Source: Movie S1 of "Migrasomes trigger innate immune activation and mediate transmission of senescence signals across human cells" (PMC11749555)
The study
The authors study migrasomes, membrane-bound vesicles 0.5 to 3 µm across that arise on the retraction fibers of migrating cells, and ask whether they have a role in cellular senescence. They use cultured human mesenchymal stem cells (hMSCs) and fibroblasts, comparing young with senescent cells.

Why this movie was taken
It is the live view of the young cells; a companion movie shows late-passage (P14) cells. These are wild-type hMSCs derived from H9 human embryonic stem cells, at early passage (P4), transduced with a lentivirus carrying TSPAN4-GFP. TSPAN4 is a transmembrane protein used as a migrasome marker; it is shown in green, the only channel. Single panel, Dragonfly confocal microscope, oil objective. The methods give one image every 5 min; the printed clock (h:mm:ss) runs from 0:00:00 to 6:45:01. Scale bar 20 µm. Some frames in the file are repeats.

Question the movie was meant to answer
How do TSPAN4-GFP-labelled cells and any labelled structures around them behave over several hours in young cells?

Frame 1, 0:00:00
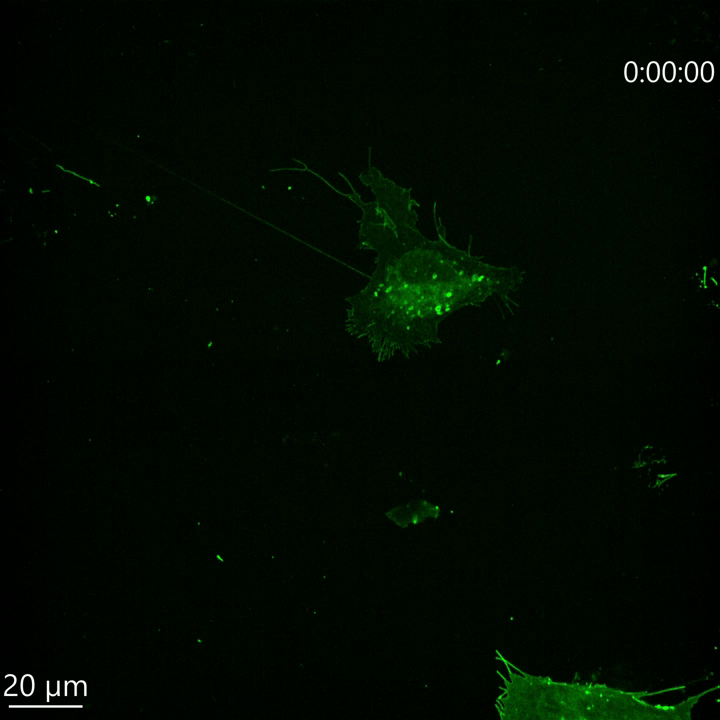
Mesenchymal stem cells crawl by pushing out actin-driven protrusions, gripping the substrate through integrins and pulling the rear forward. Where the rear stays anchored, membrane is drawn into retraction fibers. In other migrating cells, TSPAN4 gathers with cholesterol into membrane domains on these fibers, helping stiffen local swellings into migrasomes that are left behind when the fibers break. TSPAN4-GFP therefore reports plasma membrane, endosomal membrane and shed membrane together, and overexpression may itself promote migrasomes. The movie asks how much of this material young cells make and what becomes of it.

Two labelled cells are attached and spread, one only partly in view. The central cell carries TSPAN4 over its surface and in bright perinuclear puncta, probably endosomes and lysosomes. Short spikes fringe its lower margin, branched fibers trail from its upper arm, and a straight tether extends roughly 80 µm from its body; these could be retraction fibers or filopodia, since one frame cannot show direction of travel. Few swellings on them are clearly migrasome-like. Away from the cells, isolated dots, fiber pieces and a membrane patch about 14 µm across lie on the substrate, probably left by earlier migration, though debris or unlabelled cells' uptake of labelled membrane is possible.

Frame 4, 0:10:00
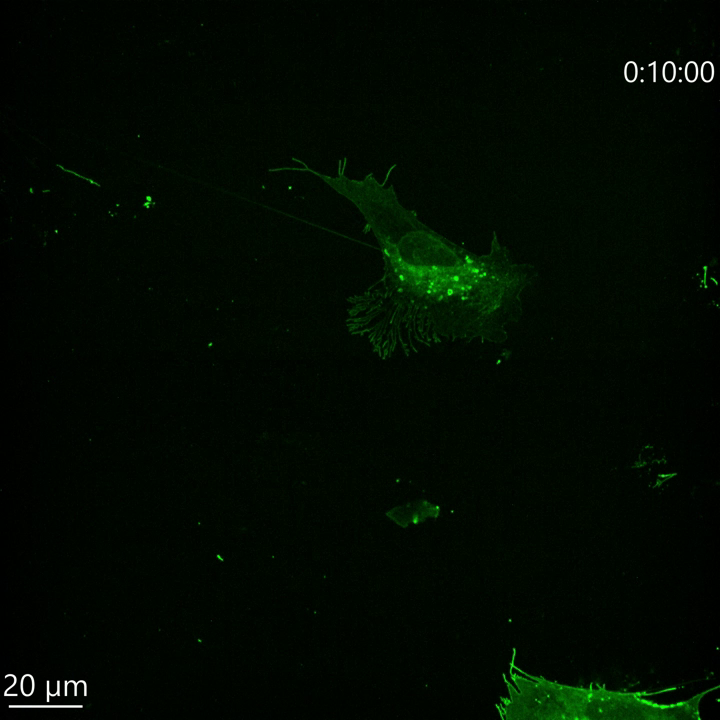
The central cell is repolarizing: it withdraws its lower-left margin while spreading a thin, faint lamella between its underside and its right tip. Where the margin pulled back, a comb of roughly 10 µm fibers now joins the body to outer tips that have barely moved. These are therefore retraction fibers, which settles the earlier doubt for this margin; probably the membrane stayed held at integrin adhesions while actomyosin drew the cell body away. No clear migrasome swellings sit on them yet.

The upper arm loses its broad lobe and realigns along its branched fibers, whose far ends hold still, so the arm appears to have advanced along them. The long tether swings with the body about its distant end, suggesting a taut strand free of the substrate along most of its length. TSPAN4-rich vesicles cluster below a now sharply outlined nucleus, although a focus shift may contribute. The lower cell trims its corner spikes, while most shed pieces, including the membrane patch, stay put.

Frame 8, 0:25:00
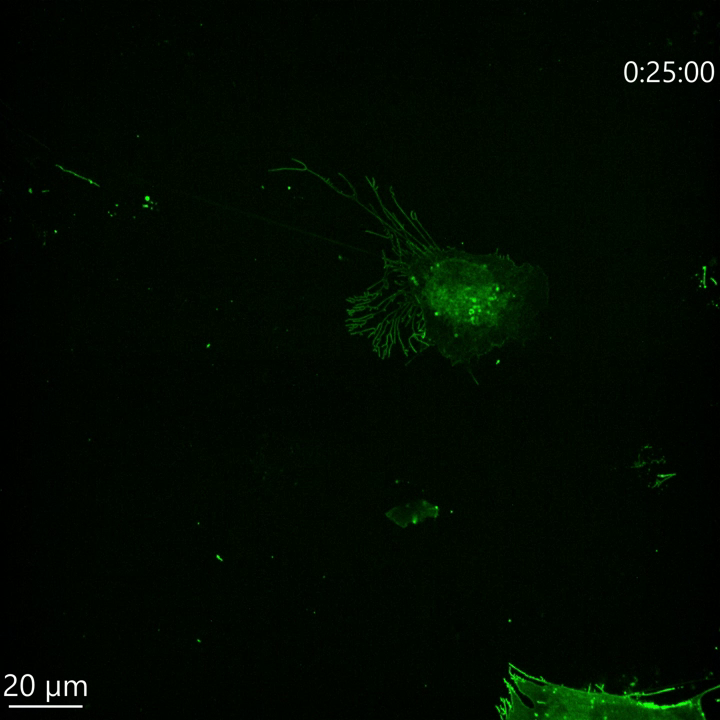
The central cell has committed to one direction: it collapses its upper arm, its rear, and pulls its body away from it behind a broad, thin lamella. The arm's advance along its branched fibers at 0:10 was brief: by 0:15 its cytoplasm has drawn back from the ground it had just gained, and by 0:25 its sheet is gone, leaving a bundle of TSPAN4-lined fibers, many 25 µm or more long, with their outer ends still in place. A protrusion that failed to hold probably became the rear.

The nucleus shifts about 12 µm toward the lamella, mostly after 0:15, while the leading edge gains only about 4 µm, so the cell becomes compact. That mismatch suggests rear contraction, probably by myosin II, after some rear adhesions yielded. Perinuclear vesicles travel with the nucleus and now overlap it.

The older comb keeps its outer tips, and its fibers lengthen at the cell side. A few fibers carry hooks or small loops, but I see no convincing migrasomes yet. The lower cell opens a small gap between one corner and its body, an early sign that this corner is letting go; shed pieces change little.

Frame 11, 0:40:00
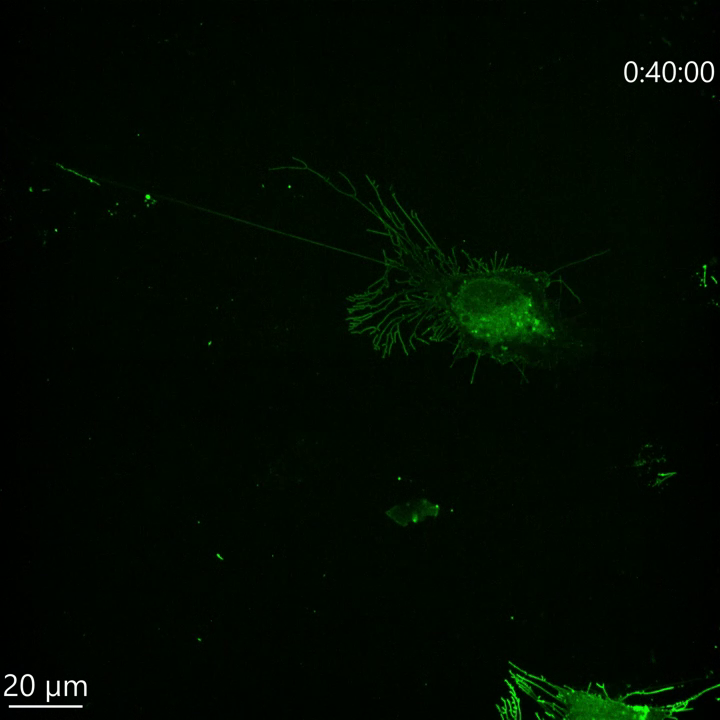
The central cell keeps moving away from its fiber-covered rear, but turns its front. Its nucleus advances about 10 µm, while a faint lamella now extends obliquely below its former direction and vesicles gather on that side, ahead of the nucleus; microtubule transport probably helps. The rear fibers still hold their outer tips and lengthen at the cell side. By 0:40 the upper margin has drawn in to leave short spikes, probably also retraction fibers. A curved filament about 15 µm long pokes from the lower margin at 0:30 and has shortened by 0:35, as a probing filopodium would. Two long fibers near the abandoned front reach beyond any edge I could see earlier, so they may be new filopodia or remnants of an undetected thin lamella.

The lower cell lets go in sequence: the gap at one corner widens by 0:30, the opposite corner withdraws by 0:35, and by 0:40 both are gone, leaving branched fibers. Adhesions yielding under tension, a few at a time, would explain this. A shed fragment beside the central cell's lower margin disappears from its place by 0:35 after contact, possibly taken up. Fibers are accumulating, but convincing migrasomes are still absent.

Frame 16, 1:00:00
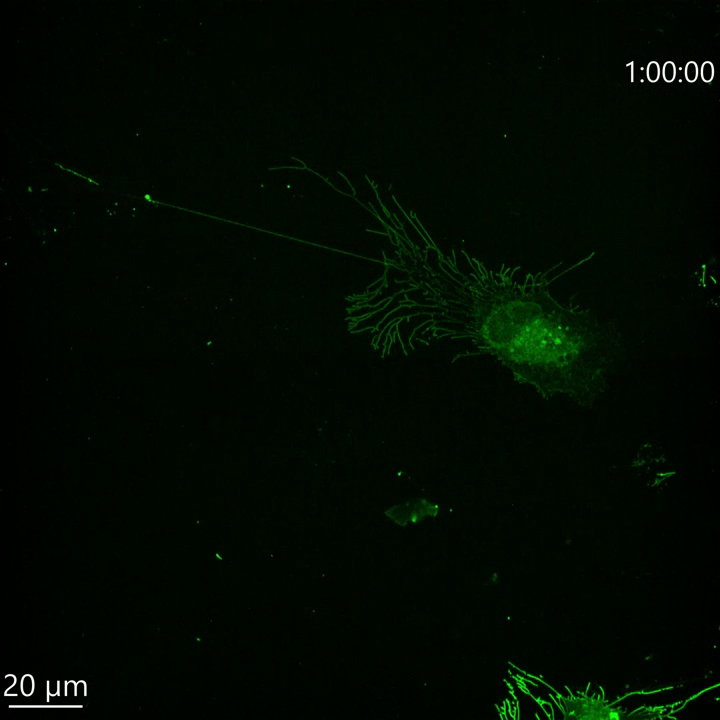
The central cell completes its turn and carries on along the new heading. Its lamella spreads obliquely, replacing the spiky lower margin by 0:45 and then reaching several micrometres farther. The nucleus follows by about 10 µm, with the TSPAN4-rich vesicles still ahead of it, so front and body now advance together, probably through Arp2/3-driven protrusion coupled to rear contraction.

Behind it, old fiber tips stay put while the fibers lengthen at the cell side, and the spikes on the upper margin elongate as that edge withdraws, supporting their identity as retraction fibers. Of the two long fibers near the abandoned front, one shortens by about 4 µm and the other disappears by 0:50, which fits filopodia or fibers that lost their anchors. The tether's near end stays fixed within the fiber field, so it no longer follows the body. Its outer part, still free, drifts sideways by about 2 µm until by 1:00 it runs into a bright shed dot; it probably caught there, and it brightens, perhaps because it came into focus.

The lower cell withdraws further, leaving its fibers attached. Some rear fibers look finely beaded, but none bears a convincing migrasome.

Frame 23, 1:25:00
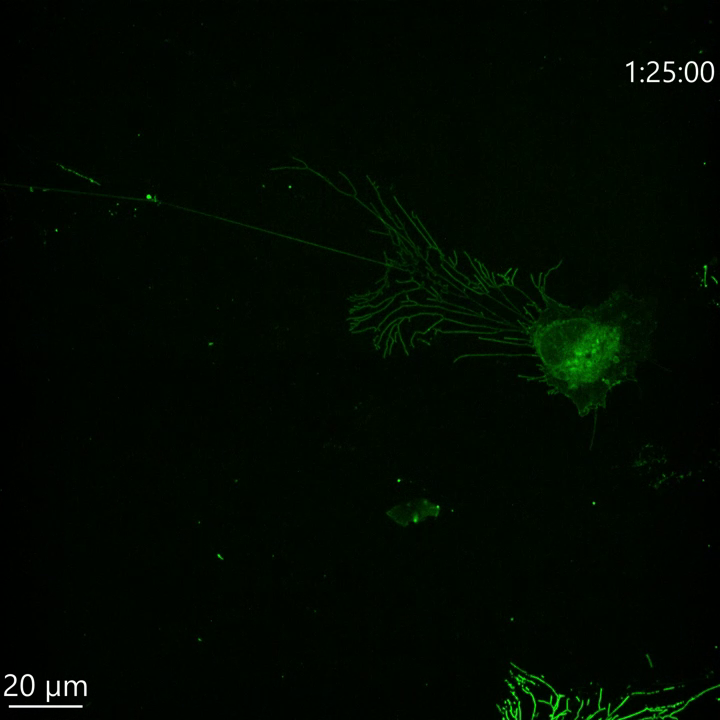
The central cell keeps crawling but steers again: its lamella rebuilds ahead of the nucleus and slightly above it, while the oblique lower front narrows to a pointed corner, mostly after 1:20. The nucleus travels about 15 µm, with TSPAN4-rich vesicles still on its leading side, suggesting that vesicles and front stay coupled while protrusions compete.

Fiber formation matches this advance. One lower rear fiber lengthens from roughly 10 to 22 µm with its tip fixed, so membrane is paid out at the cell side. An upper corner withdraws by 1:25, leaving branched fibers. The long strand nearby vanishes between 1:15 and 1:20, whereas a new 10 µm one below the cell could be a filopodium or retraction fiber.

The tether's outer part shows beyond the bright dot, and by 1:25 it bends there, so the dot now acts as an anchor. A long-lived, V-shaped piece of shed membrane ahead of the cell abruptly breaks into a row of puncta by 1:25, although the labelled cell has not reached it; an unlabelled cell crossing it would explain this. The lower cell's body leaves view. Its fibers carry beads of about 0.6 µm, near the blur limit and the smallest migrasomes, so they are too small to call.

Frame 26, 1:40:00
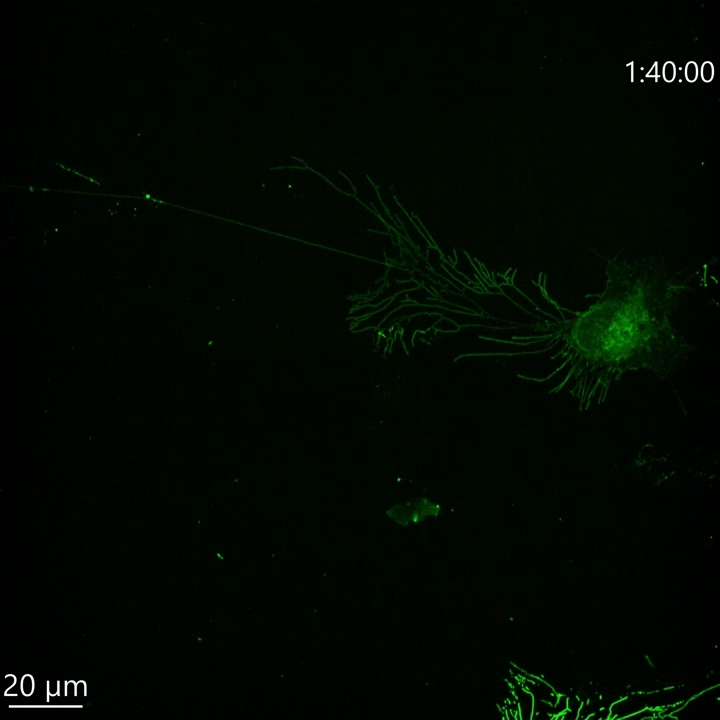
The central cell resolves its competing fronts: it abandons the lower corner and drives a broad lamella forward and upward. The nucleus follows by about 10 µm, with TSPAN4-rich vesicles ahead of it. Most of the lower corner has withdrawn by 1:35, leaving a fan of fibers that lengthens to about 10 µm by 1:40 while many tips stay put. This repeats the earlier pattern of rear contraction pulling membrane out from held adhesions. The strand below that corner disappears instead of persisting, which favors a filopodium or a poorly anchored fiber.

By 1:40, part of the oldest comb, previously smooth, turns bright, kinked and fragmented. Those fibers probably lost tension or broke and recoiled, concentrating membrane into clumps, although migrasome growth is possible. Faint puncta have shifted toward this spot, so an unlabelled or dim cell may be disturbing it. Neighboring fibers stay straight, so the change is local. I still see no clearly round migrasomes.

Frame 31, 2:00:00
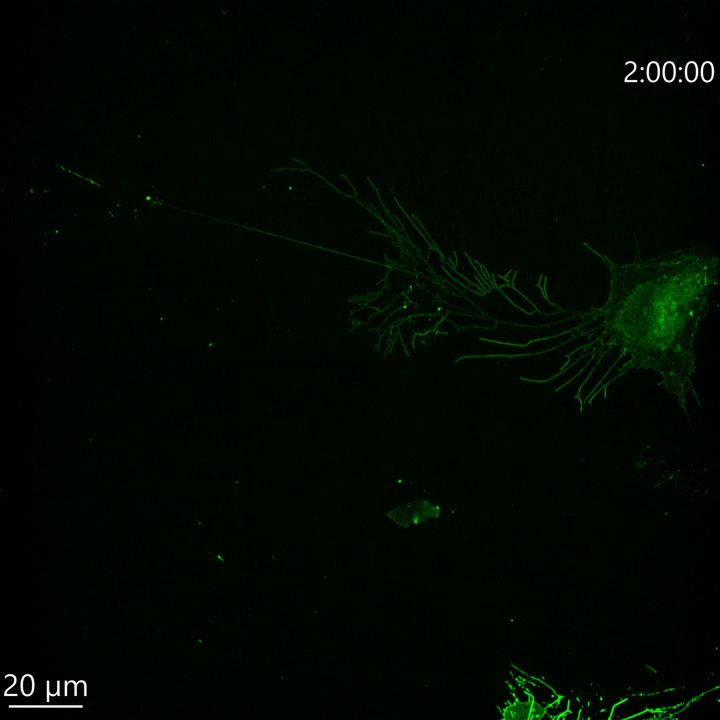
The central cell keeps advancing and spreads as it goes: its nucleus moves about 12 µm, its lower front corner refills, and its leading lamella reaches a shed fragment. By 2:00 the fragment overlaps the cell margin, so it may be taken up, although it could simply lie beneath. A short arm pokes rearward from the upper margin by 1:55, then its base withdraws, leaving a thin strand. The lower fan lengthens from fixed tips but with fewer separate strands, suggesting that fibers detach or merge into branched ones.

Damage to the oldest comb spreads upward: fibers curl by 1:50, then many fade or fragment, leaving bright puncta of roughly 1 µm. The faint puncta below have gone, strengthening the case for an unlabelled cell crossing and perhaps engulfing membrane. The puncta are migrasome-sized, but collapsed or ingested fibers fit equally well.

The tether's outer segment vanishes by 2:00, through breakage or focus. A labelled cell body also enters among the lower fibers, either the departed cell returning or another.

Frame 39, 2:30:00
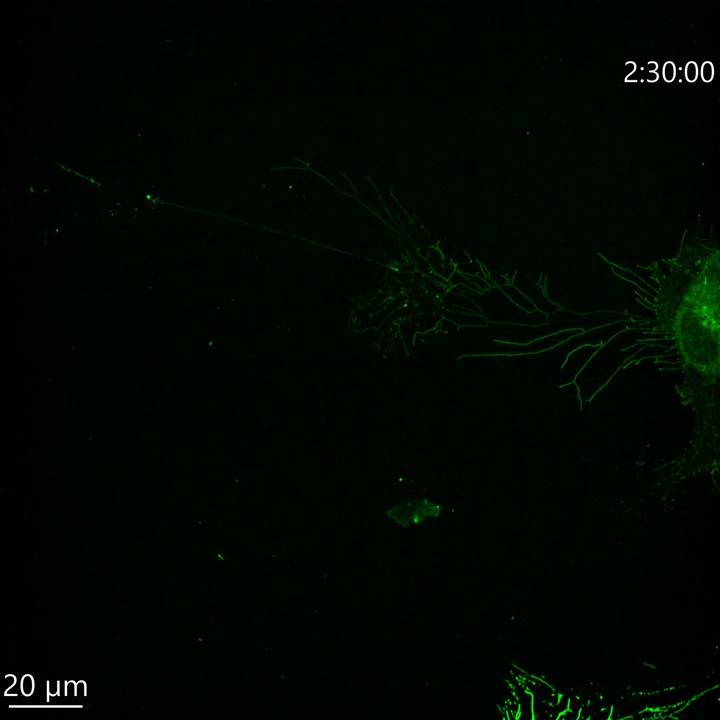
The central cell crawls onward and is leaving view, with its nucleus moving about 18 µm. A lower arm extends, and by 2:30 its end fans out over the patch of shed puncta; integrin-bound matrix or old membrane there may guide it. The puncta are themselves shifting away from the arm, so some may ride in an unlabelled cell, and contact alone does not show uptake. TSPAN4-rich vesicles now lie largely above the nucleus, although the front is cropped.

The rear margin stays fairly smooth until 2:15, then a comb of short fibers appears by 2:20 and lengthens by 2:30 as the body moves off, consistent with contraction against many small adhesions. Older anchors are less secure: one lower fiber's outer tip draws in by roughly 10 µm, while others stay put.

Kinking and beading sweep across the oldest fibers as a moving front, averaging about 0.4 µm per minute between 1:40 and 2:10. By 2:20 it reaches the tether's near end, which brightens into clumps, and the upper straight strands fragment by 2:30. An ordered front at a crawling cell's pace favors an unlabelled cell over random loss of tension, though no cell body is visible there. The puncta remain too ambiguous to call migrasomes. The lower cell body leaves view by 2:20, abandoning beaded fibers.

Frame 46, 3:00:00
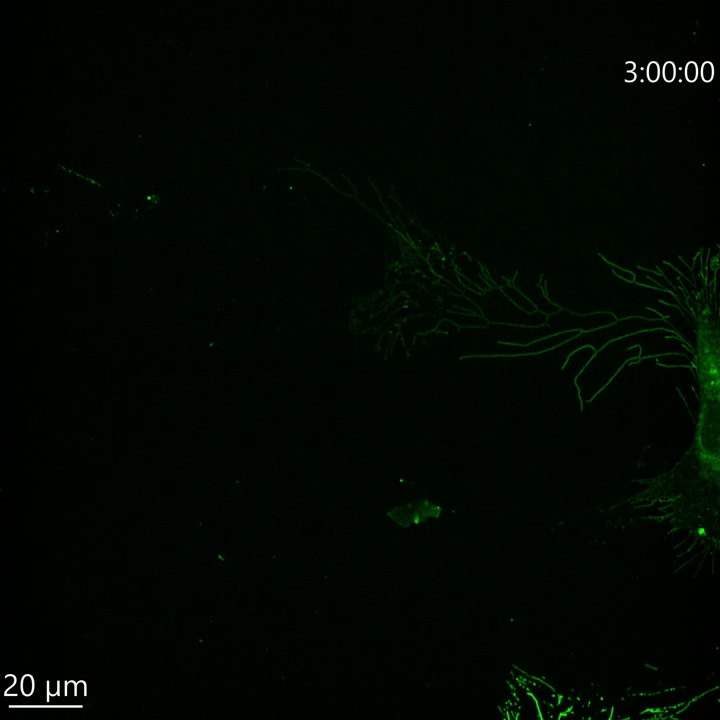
The central cell turns sharply and uses its lower arm as the new front instead of continuing out of view. From 2:45 the arm broadens into a fringed lamella, whose outward spikes are probably filopodia. The nucleus slides about 25 µm toward it, mostly after 2:35. The former upper margin sends out a small lobe at 2:45, then collapses; by 2:55 it is a dense comb of retraction fibers, which lengthens by 3:00. TSPAN4-rich vesicles now trail the nucleus, which weakens my earlier idea that vesicles and front stay coupled.

A loose cluster of faint puncta moves ahead of the new front, its far edge advancing about 12 µm between 2:35 and 3:00. These puncta travel together, so they are probably carried by an unlabelled or dim cell rather than lying on the substrate.

Older fibers mostly keep their outer tips while their cell ends curve after the turning body. One small side branch is lost by 2:50. The tether disappears between 2:30 and 2:35, after its near end was disturbed, while its end dot remains; breakage is likely, although focus could contribute. The oldest field dims, but its scattered puncta remain ambiguous. A roughly 2 µm bright body appears under the new front by 2:50: ingested material, an endosome or shed membrane, not demonstrably a migrasome.

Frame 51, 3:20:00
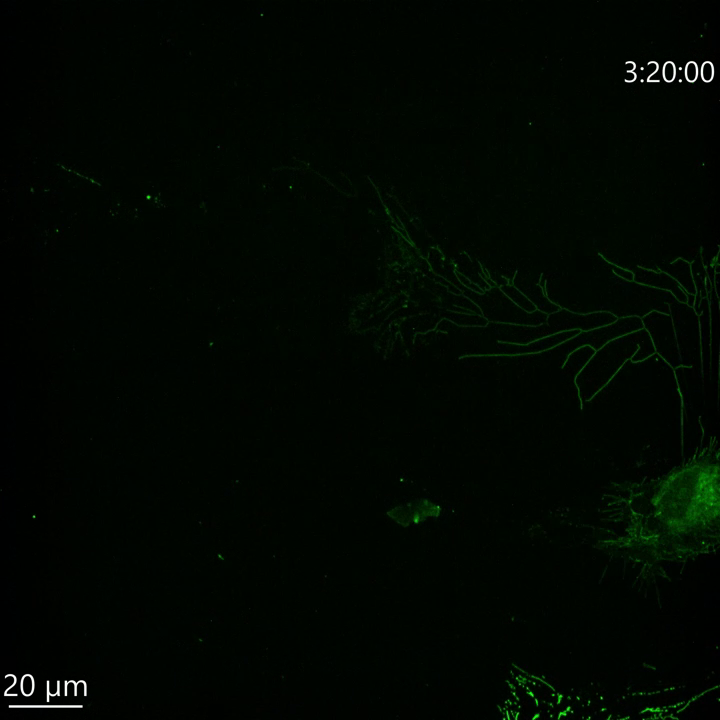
The central cell's rear abruptly lets go. Between 3:00 and 3:10 its tail snaps back roughly 40 µm (the 3:05 picture repeats the 3:00 one, so the release is timed only to within ten minutes), and the cell becomes compact around a nucleus shifted about 15 µm along the new heading. Release of the remaining rear adhesions under built-up actomyosin tension would explain the speed.

The comb's outer tips hold, so membrane is drawn into long, straight strands running to the body. These are fainter than the older fibers, probably because they are thinner or out of focus. The curved older fibers are pulled into angular, Y-shaped junctions that keep rearranging to 3:20, suggesting that they carry load as one connected network. In the oldest field, the disturbance reaches the former upper arm's longest fiber, which loses its middle by 3:20 and leaves its branched tip isolated.

TSPAN4 signal now surrounds the nucleus, probably because the cell is thicker there. The front gains only a few micrometres, and its smooth lamella gives way to branched spikes, either filopodia or local retraction fibers. The bright body beneath it is gone by 3:10, its fate unclear. The new strands carry no convincing migrasomes.

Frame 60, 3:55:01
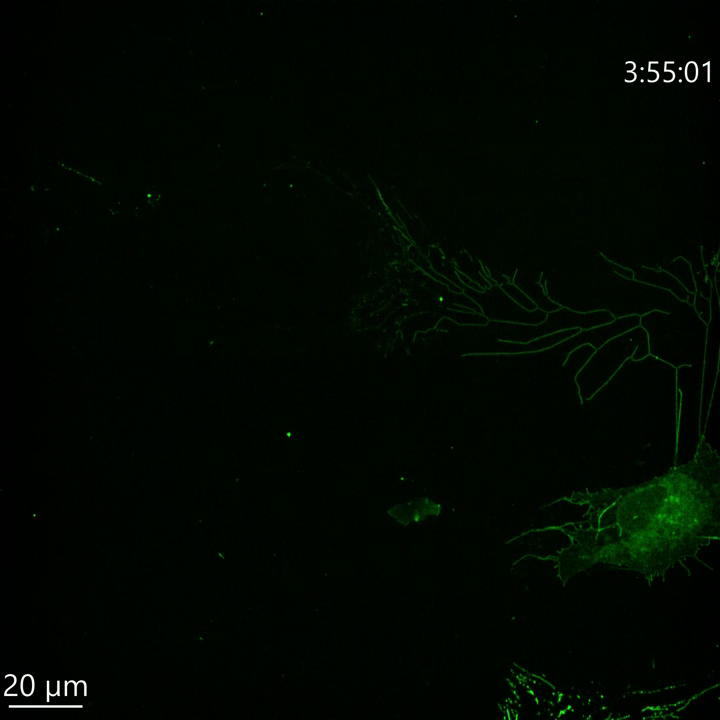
The central cell reopens a front after its recoil and crawls on along the new heading. The branched spikes, which I had left as filopodia or retraction fibers, push their tips outward about 25 µm, in an early burst by 3:25 and again after 3:40, so most are probably filopodia or narrow actin protrusions. From 3:40 a thin lamella fills in near their bases, and the nucleus follows by about 10 µm. TSPAN4-rich vesicles again trail the nucleus.

Behind it, the upper margin loses much of its fine comb and tapers toward a few straight strands, suggesting that fibers merge or are resorbed, while the distant anchors hold. One faint strand loses its upper part between 3:30 and 3:35, leaving a shorter, brighter piece beside its neighbor; it probably detached, recoiled and thickened.

The older network is largely stable, so its breakdown has slowed. Two bright puncta appear abruptly by 3:50 and 3:55, far from the cell; with no visible growth on a fiber, they may be drifting vesicles or debris, not demonstrable migrasomes.

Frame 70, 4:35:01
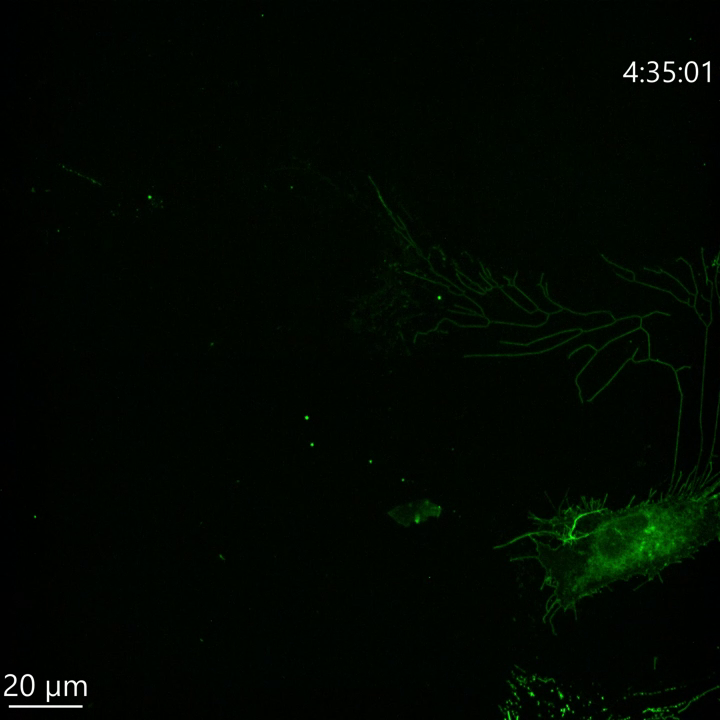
The central cell shifts its advance toward its lower front corner while contracting its upper margin. That corner extends about 13 µm, partly through spikes that are probably filopodia, and the nucleus follows by about 10 µm. By 4:05 the upper edge shows short fibers, which lengthen into a comb by 4:35, so rear contraction is again drawing membrane from held adhesions. TSPAN4-rich vesicles still trail the nucleus.

The upper-front spikes mostly withdraw, though one reaches a few micrometres farther. Their bases condense into a bright loop, where gathered or folded membrane probably concentrates TSPAN4; this is not a migrasome. The short strand and its neighbor become one kinked fiber by 4:05, supporting strand merging.

The older network mostly keeps its layout but dims, possibly through bleaching. In its oldest part, however, one straight fiber has a loose end that starts to swing after 4:15, moving about 3 µm by 4:35. Far from the cell, two puncta appear by 4:05, while an earlier one moves about 7 µm over the same period. Loose material displaced in two places favors an unlabelled cell pushing or carrying it over migrasomes growing in place, although free drift of the punctum is possible.

